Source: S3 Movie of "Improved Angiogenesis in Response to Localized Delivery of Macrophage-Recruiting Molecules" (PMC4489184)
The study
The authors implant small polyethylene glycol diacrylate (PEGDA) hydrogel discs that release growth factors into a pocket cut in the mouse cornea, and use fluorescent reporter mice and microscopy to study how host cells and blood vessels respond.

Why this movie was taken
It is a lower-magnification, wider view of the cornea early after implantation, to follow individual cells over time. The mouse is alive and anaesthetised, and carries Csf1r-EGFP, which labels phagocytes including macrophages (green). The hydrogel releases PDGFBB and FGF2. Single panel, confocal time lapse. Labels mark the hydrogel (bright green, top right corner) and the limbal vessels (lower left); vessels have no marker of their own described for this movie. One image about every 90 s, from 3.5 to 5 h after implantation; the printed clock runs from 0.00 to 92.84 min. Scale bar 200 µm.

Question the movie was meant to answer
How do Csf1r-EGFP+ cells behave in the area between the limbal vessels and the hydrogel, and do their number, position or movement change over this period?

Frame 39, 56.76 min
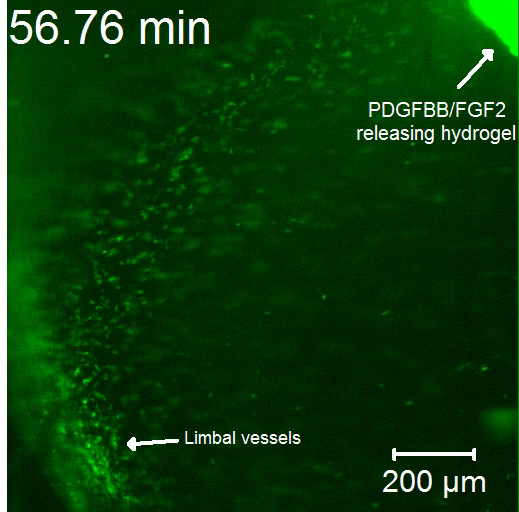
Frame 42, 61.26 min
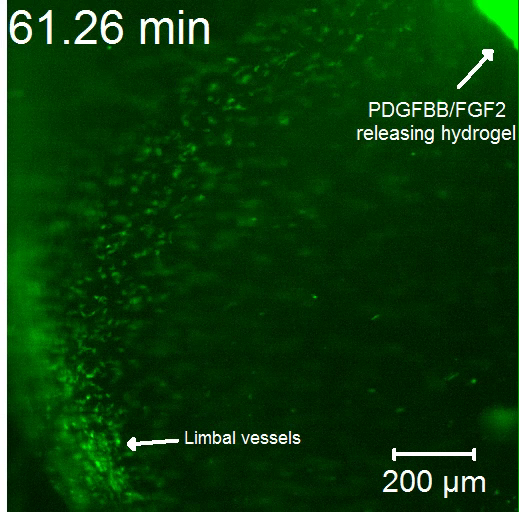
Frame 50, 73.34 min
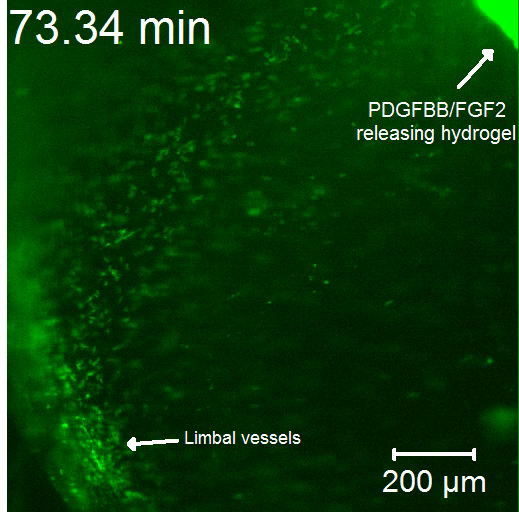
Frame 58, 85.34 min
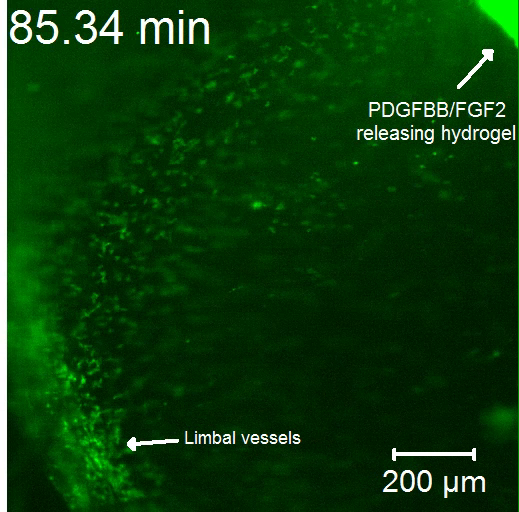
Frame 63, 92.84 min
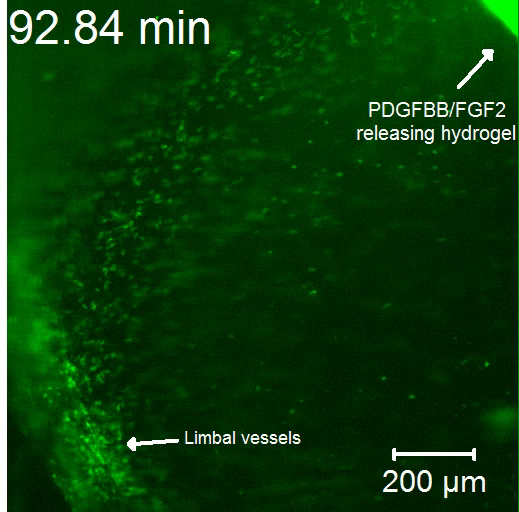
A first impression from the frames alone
Compact phagocytes populate the mid-stroma without a visible front advancing from the limbus. Seen: few distinct compact cells lie here in the first 12 min, but from about 49 min, and clearly from 73 min, many small rounded cells are scattered over a wide area. They appear across the zone rather than as a column or front leaving the band, and the band does not visibly empty. Earlier notes count about 7 rising to about 30. Established: monocytes and neutrophils can express Csf1r reporters, and they crawl faster than most resident macrophages. Inference: the cells may enter from another depth, such as the pocket plane or anterior stroma, or from outside the field. Resident cells could also round up and mobilise in place. Slow refocusing onto a deeper or shallower layer remains a serious alternative.

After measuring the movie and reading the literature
More phagocytes near the gel, source unresolved
In one film of one mouse, extra small immune cells appear in part of the clear cornea near a growth-factor gel (2 rising to 15 in frames matched for focus), but the film is one drifting optical slice and cannot show where those cells came from.

The tests that would locate the source of these cells failed or cannot be run. After drift subtraction 18 of 19 late tracks near the gel head toward it, but so do 5 of 5 tracks of resident cells at nearly the same speed. That motion is leftover tissue drift. Of 22 cells near the gel in the last frame, none could be traced to the band, but most tracks are too short to be informative. There is no z-stack and no second marker.

The cornea is a dome and this movie appears to be one optical slice through it (inference: a sharp arc of cells with blurred cells on both sides). The slice does not stay still. Interior brightness jumps at frames 23 and 59 and different cells snap into focus. The arc creeps toward the limbus while gel edge and resident cells slide up and right. In the lower interior nearly stationary cells vanish and return; in the middle, counts go from 1 to 9, to zero at the first jump, to 12 and back to 1. So a wide population of the mid-stroma is not supported.

One region differs. In the upper interior near the gel, sharp cells rise from 0-1 to 18 and blurred cells from 8 to 30. I compared five pairs of frames matched for focus on resident cells. Two show a clear gain, 2 to 15 and 3 to 15, both ending at frame 63; two show a small gain, 0 to 2 and 2 to 4; one falls, 6 to 4. The two positive pairs also match reasonably on blurred texture in the upper zone itself, 0.77 and 0.76, and an overlay shows new sharp cells over shared background. A real late gain is therefore likely in this one eye, but not certain, and the 49-minute onset is not secured.

No advancing front was seen, and the band stays full. Neither argues against limbal supply, since cells could arrive above or below the slice and the limbus could refill the band. Entry from another depth is allowed, not shown.

The paper reports phagocytes migrating from limbal vessels toward this gel, with Fig 5g-i taken from this experiment, and EGFP+ stromal cells negative for PH3 at 6 h. It does not count the interior over time. Limbal entry of leukocytes within hours of corneal injury is known. What remains new is small: a local late gain, and a warning that focus and drift shape what this movie seems to show.

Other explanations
1. Focus or tilt change alone (about 30%). For: jumps at frames 23 and 59; middle and lower cells appear and vanish with them; 3 of 5 matched pairs show little gain or a fall. Against: the two late matched pairs, and upper counts that survive the jump at 59 (14->13) though they fell at 23 (6->2); blurred cells also rise.
2. Real entry from another depth or the pocket plane rather than the limbus (about 15%). For: no in-plane front; cells sharpen in place and in small clusters around (255,205), (310,280), (430,170); 0 of 22 linked to the band. Against: nothing direct; limbal cells arriving below or above the slice would look the same, and short links make the 0 of 22 uninformative.
3. Resident cells rounding up or mobilising in place (about 5%). For: blurred cells are present from the start. Against: blurred spots increase rather than being converted (8->30).
4. Division (under 5%): the authors saw no mitosis in their movies and EGFP+ stromal cells were PH3 negative at 6 h.

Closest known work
Nearest: the source PMC4489184 (opened). Same movie, same recruitment near the gel, assigned to limbal vessels. Left as new: only the location of the late interior gain and the finding that focus jumps and tissue drift affect the movie.
PMC9006562 (opened in passages): states that after corneal abrasion neutrophils leave limbal vessels within hours and migrate through the stroma. Same route and time scale; fixed tissue, different injury and marker.
PMC3197633 (opened in passages): two-photon imaging of sutured mouse cornea, stromal immune cells about 9 µm/min. Same tissue, two weeks after suturing, other labels.
PMC5562841 (not opened; abstract opening only): CCR2- and CCR2+ corneal macrophages after abrasion.
Eight searches found no paper on a front-less early mid-stromal population; this does not show there is none.

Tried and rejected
Directed motion toward the gel: withdrawn. Resident cells show the same drift-subtracted motion after frame 36 (5 of 5, median 0.71 px/frame, against 0.75 for upper-interior cells); before frame 36 residents are near zero (0.08; 9 of 16 positive) and 8 of 11 upper-interior cells positive with an interval that includes zero. The drift reference correlates only 0.5-0.9.
Backward linking to the band: 0 of 22, tracks too short.
Frame 23 vs 59 as a matched pair: rejected, poor match.
Radial front: onset order weak and noisy.
Spliced or frozen frames: every frame differs, and the clock irregularities at 45.00->46.26 and 71.76->73.34 min show no step.
Overall brightening: interior mean 40.4 at start, 40.7 at end.
Green patch lower right: fixed within 0.2 px while tissue moves, so probably a reflection.
S2 as influx control: short and small field.
The first reader's 7 to 30 was not reproduced exactly; it depends on zone and threshold.
Side finding: the gel edge and resident cells drift up-right, the direction the paper marks as migration in Fig 5g. Whether the published tracks were drift-corrected is not stated in passages found.

